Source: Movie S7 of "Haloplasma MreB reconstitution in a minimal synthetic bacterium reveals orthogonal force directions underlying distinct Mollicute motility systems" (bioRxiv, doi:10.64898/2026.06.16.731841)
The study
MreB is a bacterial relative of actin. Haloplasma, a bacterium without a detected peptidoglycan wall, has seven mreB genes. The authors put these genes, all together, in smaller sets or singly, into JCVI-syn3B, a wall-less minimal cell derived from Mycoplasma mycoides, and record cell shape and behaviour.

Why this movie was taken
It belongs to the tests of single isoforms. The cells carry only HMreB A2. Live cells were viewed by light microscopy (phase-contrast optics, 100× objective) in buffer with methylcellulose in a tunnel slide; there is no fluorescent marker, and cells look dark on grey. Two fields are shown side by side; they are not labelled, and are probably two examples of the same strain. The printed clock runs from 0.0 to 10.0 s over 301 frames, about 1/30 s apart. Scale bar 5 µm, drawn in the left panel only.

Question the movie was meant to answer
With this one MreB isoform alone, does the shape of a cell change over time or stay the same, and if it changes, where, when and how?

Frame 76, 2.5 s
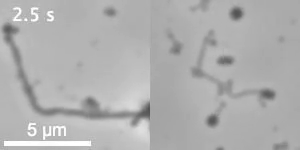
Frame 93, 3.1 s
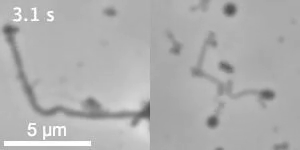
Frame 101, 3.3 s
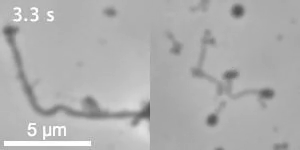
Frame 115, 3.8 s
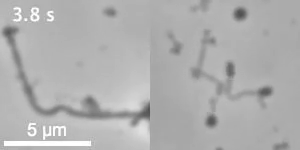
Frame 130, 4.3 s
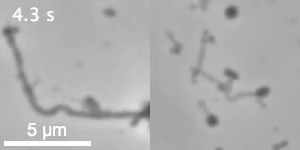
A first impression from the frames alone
Single-site kink that grows slowly, is held for about four seconds, then is lost in steps. Seen: a crest forms beside the corner from about 2.4 s, reaches about 0.4 µm by 6.5 s, stays at one place without travelling, then flattens between about 7 and 8.1 s while the side body stays put. Thermal bending of a freely flexing tube should fluctuate about a mean, and the free arm in the other field recoils within tenths of a second. Growth over about a second followed by a plateau and loss looks more like a switched local state. Inference: an A2 filament patch could impose and release curvature, or a tube compressed between two held points could buckle and slip. The second needs no A2 activity. The study reports only about 2 in 3,600 A2-only cells forming a transient curve, so this may be one of those rare events.

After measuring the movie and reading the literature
Bacterial tube kinks, holds, then straightens in steps
In one cell of a wall-less minimal bacterium carrying a single actin relative, the cell tube formed a bend at one spot, kept it for about four seconds while its free arm slid in by a matching length, then straightened in steps; the movie cannot tell whether the protein drove this or the tube passively buckled and slipped.

The count first: this is one event in one cell, and the source preprint already shows it. No matched control exists in the movies, so the cause is untested.

The event itself is real. One long tube in the left field forms a second bend just past its corner. The kink angle rises from 11° to about 45° between 2.4 and 3.3 s, creeps to 55°, steps to 65-69° near 6 s, falls to 22° by 7.4 s, rests for half a second and is back near baseline at 8.1 s. The crest stays within about 0.1 µm of one place, while the tube beyond the side body hardly moves. Two corrections to the first account: the site already flickers and steps up between 1.2 and 1.8 s, and the hold is a creep followed by a second step, not a flat plateau.

The kink needs about 100 nm of extra tube during the hold and 170 nm at the peak. A spur on the free arm moves towards the corner by matching amounts. So the tube is close to inextensible and the arm slides in and out. That says how the shape is made, not what powers it.

Order of events gives a mixed answer. If the free end were pushed and the tube buckled, the end should move first. In the main rise it does not: the kink is half-grown at frame 85-86, the head has half-moved at 95-96, and only a bump on the arm is slightly earlier than the kink. In the loss, the arm's slide comes before the kink's, but the head again lags. The head does swing before the second step, yet of five such swings only one preceded a gain. Flicker, locking and rests suit a tube that buckles and slips between contacts (about 45%); the fixed site and the late head suit an A2 patch with several curved states (about 43%). Free thermal bending alone is unlikely, given a seconds-long shift some 20 baseline SD.

The other movies do not decide it. A2 cells in movie S6 are round; a thick B1-C2 tube is still to 28-54 nm but is not matched. The preprint reports two such cells in about 3,600, arrows this kink in Fig. 2D and reads it as residual activity. Hold, steps and sliding are not discussed. Fig. 4F gives A2 rates of about 300-650°/s; this kink opens at 40-70°/s over several frames, a question for the authors since definitions may differ. Single-MreB kinking is known for Spiroplasma MreB5. An A2 ATPase mutant and A2-free tubes held alike would decide.

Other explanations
1. A2-driven local curvature switching on and off (about 43%). For: fixed site, long-lived levels, kink ahead of the head in the rise, and the paper's reading. Strains with many elongated cells, B1-C2 and B2-C2, have no type I bar in Fig. 4C; but with at least 118 cells per strain counted, an event this rare would be missed. Against: two of about 3,600 cells; no A2 mutant; rate 40-70°/s, well below the Fig. 4F A2 box of about 300-650°/s; arm leads in the fall.
2. Free thermal bending of a uniform tube (about 5%). Against: a seconds-long shift some 20 baseline SD at one site with the neighbouring tube still. Thermal motion may trigger steps.
3. Passing cell, flow or unseen object lifting the tube (about 6%). A faint speck lies near the site in some frames; not tracked.
4. Artefact (about 1%): drift, focus, splice or tracing; argued against by the still background and plain visibility.

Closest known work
Nearest: the source preprint itself (opened), same cell and event. Left as new: only the time course and the length budget, in one cell.
PMC9663586 (opened): single Spiroplasma MreB5 gives Mycoplasma capricolum helicity and kink movements. Same: one MreB isoform deforming a wall-less mycoplasma. Differs: helical cells, propagating kinks.
PMC9710875 (opened): single SMreB1, 3, 4 or 5 in syn3B gave no shape change; movement came with pairs. Differs: no held local bend.
PMC11178357 (abstract only): self-buckling of gliding cyanobacterial filaments; related mechanics, other system.
PMC13310577 (abstract only): MreB imaging in syn3B helicity switching.

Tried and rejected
Head centroid by threshold was contaminated by the arm, replaced by template tracking; that template weakens when the head turns (minimum correlation 0.63). Upper-arm matching failed after 5.8 s (down to 0.19) and is not used. Cross-correlation lags were unstable (heady +13, -9 and +4 frames in the three phases), so half-times at three smoothings were added. Early right-field traces crashed or missed the tube; the corrected one has single-frame noise of 62-71°/s and loses the tube later. The S3 type I panel was meant as a positive control for angular rate but the tracker jumped to another object; not used, so my rate measure lacks a fast positive control. S6 helices gave column ranges up to 0.5 µm because other cells or steep slopes enter the window; only thick B1-C2 is clean (28-54 nm over 5 s), and it is another strain.

